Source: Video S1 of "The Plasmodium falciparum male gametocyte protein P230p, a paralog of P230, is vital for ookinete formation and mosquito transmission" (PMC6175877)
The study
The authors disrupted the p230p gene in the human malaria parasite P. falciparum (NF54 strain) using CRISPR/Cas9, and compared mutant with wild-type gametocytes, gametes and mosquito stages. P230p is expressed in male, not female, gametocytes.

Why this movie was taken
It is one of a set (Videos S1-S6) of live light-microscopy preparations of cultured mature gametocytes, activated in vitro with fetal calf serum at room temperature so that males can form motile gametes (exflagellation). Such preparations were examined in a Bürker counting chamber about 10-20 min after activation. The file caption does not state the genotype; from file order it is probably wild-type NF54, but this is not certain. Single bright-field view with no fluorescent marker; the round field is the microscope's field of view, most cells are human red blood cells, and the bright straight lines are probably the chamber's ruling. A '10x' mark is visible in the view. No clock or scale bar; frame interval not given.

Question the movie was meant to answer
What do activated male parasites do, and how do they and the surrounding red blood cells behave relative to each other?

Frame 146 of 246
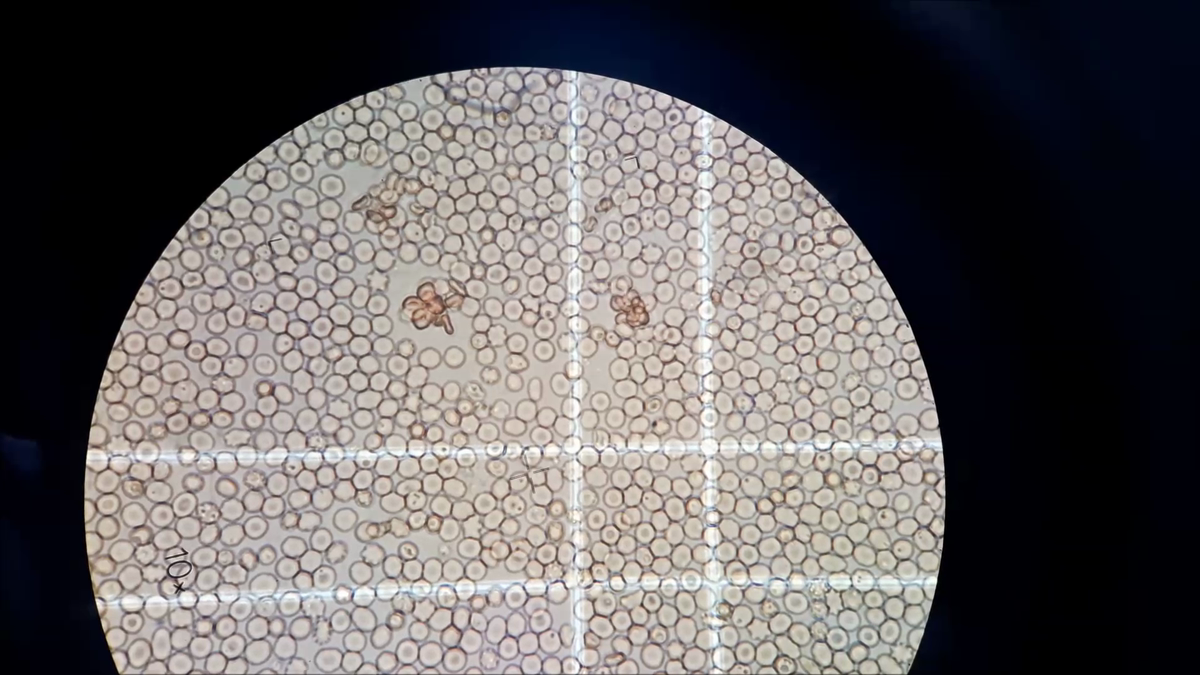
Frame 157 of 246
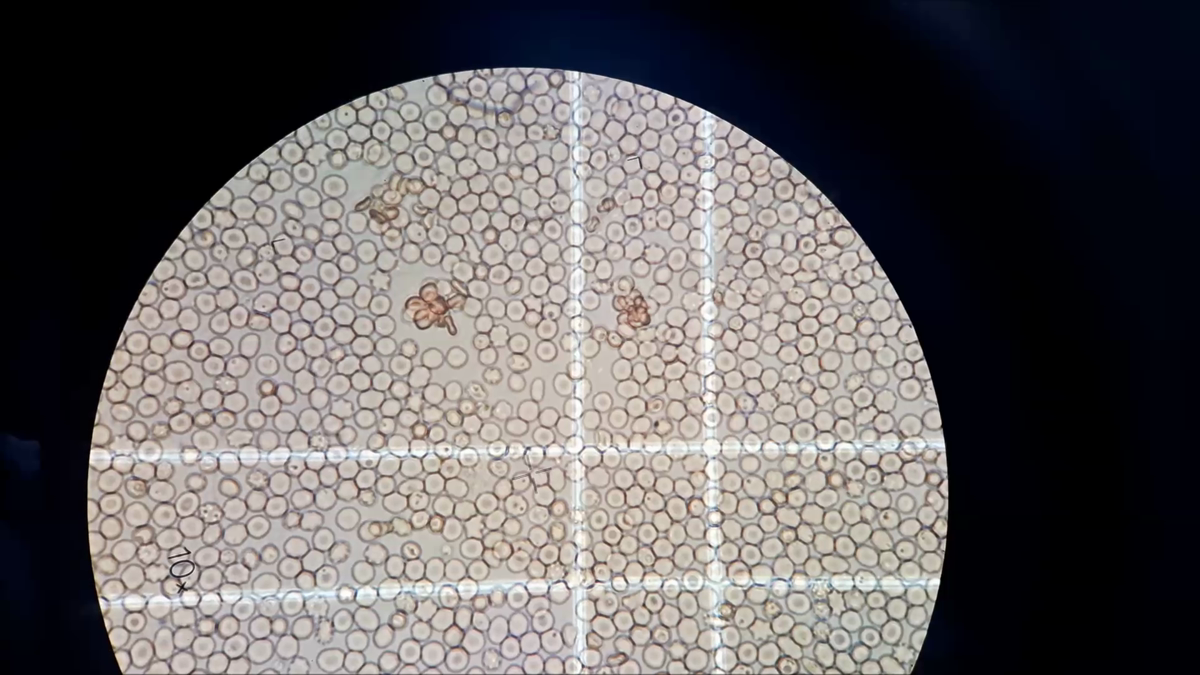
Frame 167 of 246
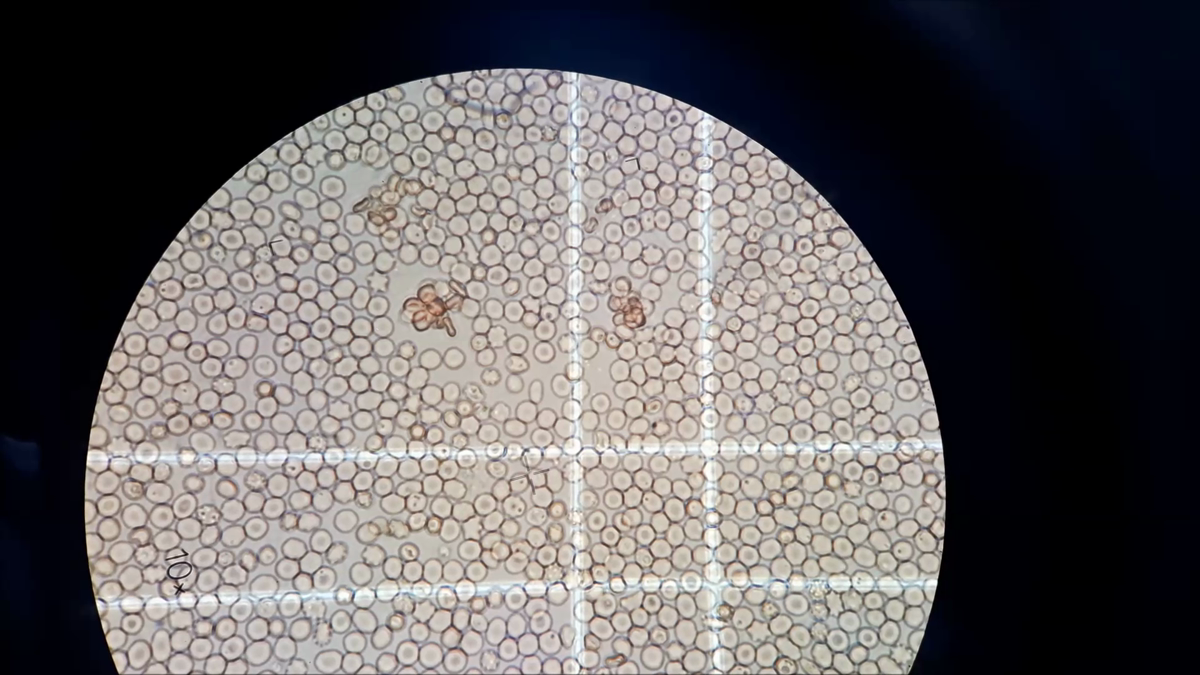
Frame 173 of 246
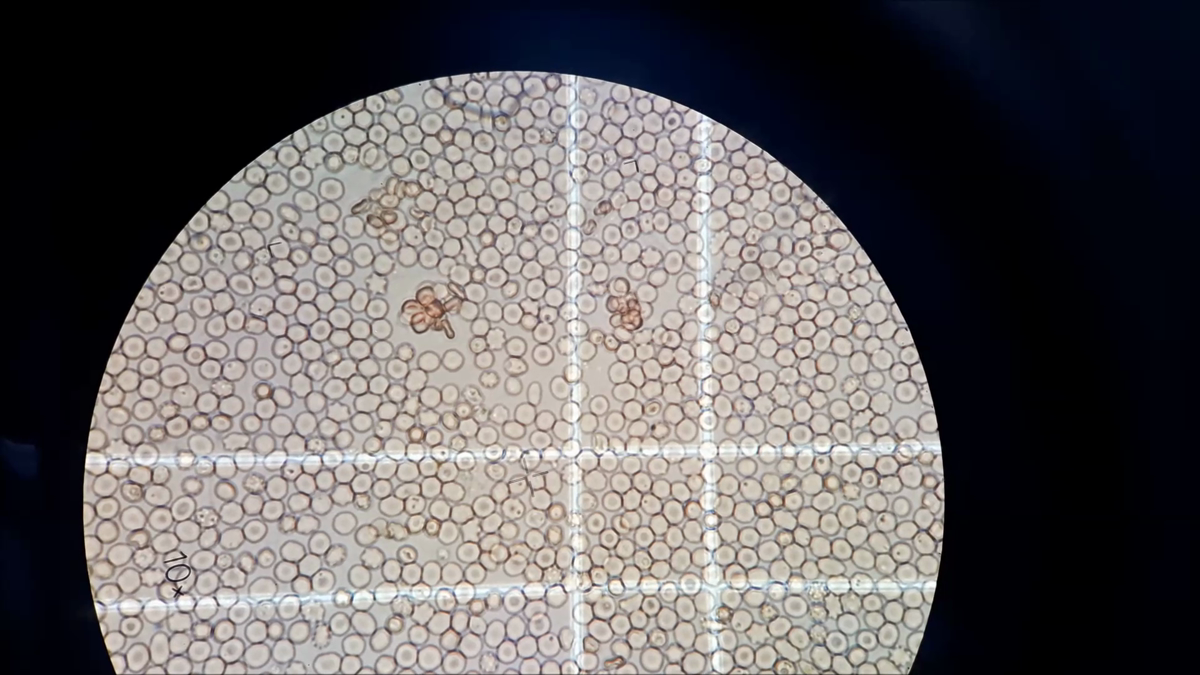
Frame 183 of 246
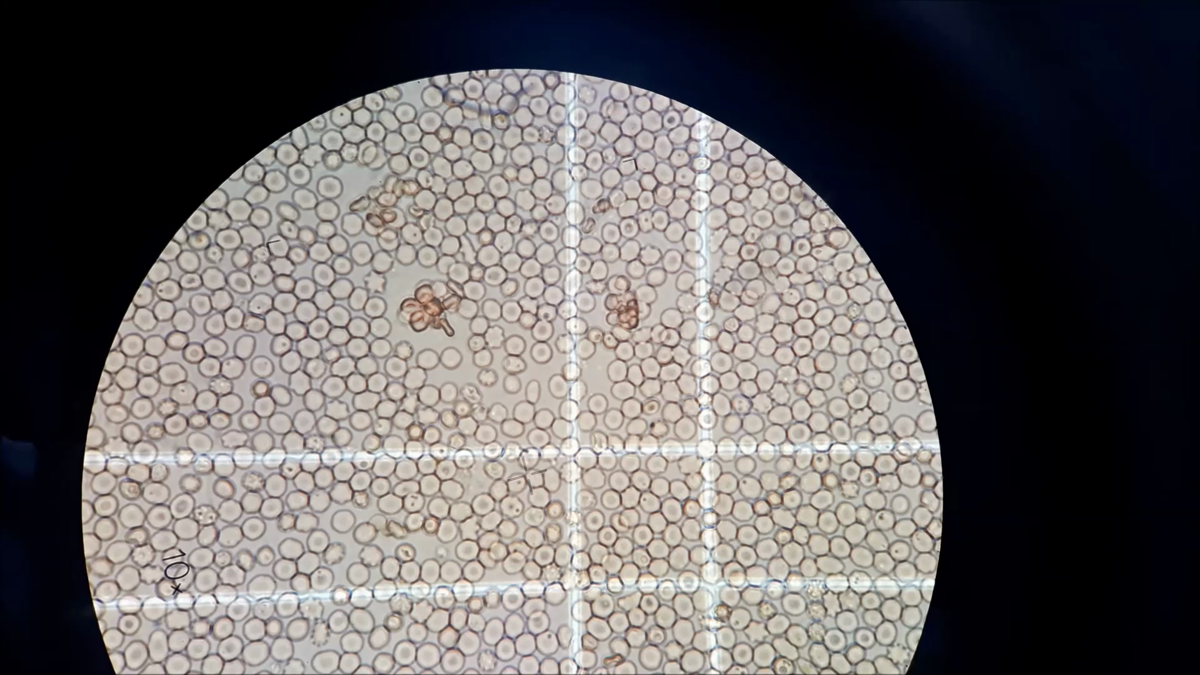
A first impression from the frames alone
One settled red cell is drawn in, pushed back, then tipped up repeatedly with no visible link to the clump. Seen: a disc that had been still moves in by about 0.8 cell diameter (145-173) and back by about a third (203-212). It stands edge-on about one cell width from the bundle at about 218-221, bows, turns again at about 229-232, rolls oblique by 239-240 and is upright again at 246. Discs farther out stay flat. Inference: an unresolved thin tether or a swimming gamete acts beyond the clump's visible edge. The reversal shows that contact is not yet stable adhesion, so this may be a capture attempt in progress, which a count of finished centres would miss. Contact through the dotted disc could explain the sliding, but it explains poorly the upright pose at a distance.

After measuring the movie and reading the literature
Red cell pulled and tipped beside parasite clump
In one movie, one red blood cell beside a clump stirred by male malaria gametes was pulled in, partly let go and twice turned on edge; both turns began while it visibly touched another cell or the clump, although it stayed on edge for nine frames with no visible contact.

What holds this red cell cannot be tested here: no flagellum is resolved, there is no label, and no control of stated genotype. One expected sign of simple contact also failed: in 9 of 19 edge-on frames the cell has no visible contact.

Male malaria parasites that have just released gametes bind nearby red cells and draw them into writhing clumps, the exflagellation centres that the source paper scores as end states. The first reader noticed one bystander red cell pulled in, pushed back and tipped on edge beside such a clump.

The motion is real, for one cell in one movie. After registration, an ellipse fit followed the cell in every frame from 145 to 246. It moved inward 0.84 of its diameter by frame 173 and back 0.30 between 203 and 212. Its short axis fell from 18.8 to 6.4 px, reopened to 13.6 at 236 and closed again at 242-246. Eight of 215 tracked candidates moved more than 5 px, all in or touching this clump. Drift and the streak of shading do not explain it.

The claim of no visible link holds only for frames 221-229, when the gap to the red bundle reaches 0.74 diameter. A pale 'dotted' disc that moves with the clump had swept onto the bystander from about frame 57. Contact is visible when the slide starts and at the onset of 2 of 2 tilts. That is association, not cause: the same cells also overlapped or touched for long stretches with little motion (f69-99, f177-203), and the bystander touches its upper neighbour too, which shifted about 3 px.

S2 is the same field at higher magnification. There the bystander's old place is empty, and a tilted cell without an S1 counterpart sits at the clump's edge. If S2 is later, this fits a completed capture, but the order of filming was not established and the cell's identity is inferred. S2 is not an independent repeat. The full sequence was found in 0 of 4 other movies; S7 shows a loosely similar upright cell, S4 showed none and S3 could not be judged.

Committed reading (about 65%): ordinary centre growth by intermittent contact, largely through an already held rim cell; an unseen tether or gamete is the main rival (20%). Adhesion of gametes to neighbouring red cells is already reported (PMC6175877; PMC8853644). What remains is a single cell-by-cell example of a known process.

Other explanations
1. Unseen tether or free gamete acting across the gap as the main cause: about 20%. For: 9 of 19 edge-on frames without contact, and bowing. Against: contact at slide onset and at 2 of 2 tilt onsets; contrast enhancement and frame differences show no clear filament, but no bare flagellum was available to validate that negative, so it counts little.
2. Wedging between dotted disc and upper neighbour, or local flow stirred by the clump, without adhesion: about 14%. For: the disc abuts the upper neighbour; contact without drag occurs. Against: it was drawn inward 0.84 diameter while the upper and right neighbours moved only about 3 and 1 px.
3. Artefact of drift, focus or shading: about 1%. Controls are still. The streak at upper right is a large curved defocused object present throughout, probably optics dirt.

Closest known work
Nearest opened: PMC6175877 (source). Same: males attach to red cells and form dense centres, in more than 90% of WT males and under 5% of mutant males. Differs: end states only.
PMC8853644 (opened by passages). Same: live brightfield and SiR-tubulin imaging of P. falciparum microgametes emerging and adhering to neighbouring erythrocytes. Differs: no retrieved passage describes capture and release of a bystander cell; its videos were not viewed and may show it.
What is left as new: only the cell-by-cell sequence in, back and tipped, for one cell, with contact through a rim cell.
PMC9788556, PMC12594191, PMC4150949, PMC2944832: search openings only, not opened.

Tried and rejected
Interior segmentation failed because outlines touch; ellipse fitting replaced it. Template matching loses the outer disc once it moves and tilts (NCC about 0.35-0.6), so only the ellipse track is used for it. Filament search by contrast and frame differences found nothing attributable to a flagellum, unvalidated. Shading near the site as a swimming body was rejected. Ordering S1 and S2 by registration score or upper-neighbour position did not discriminate.

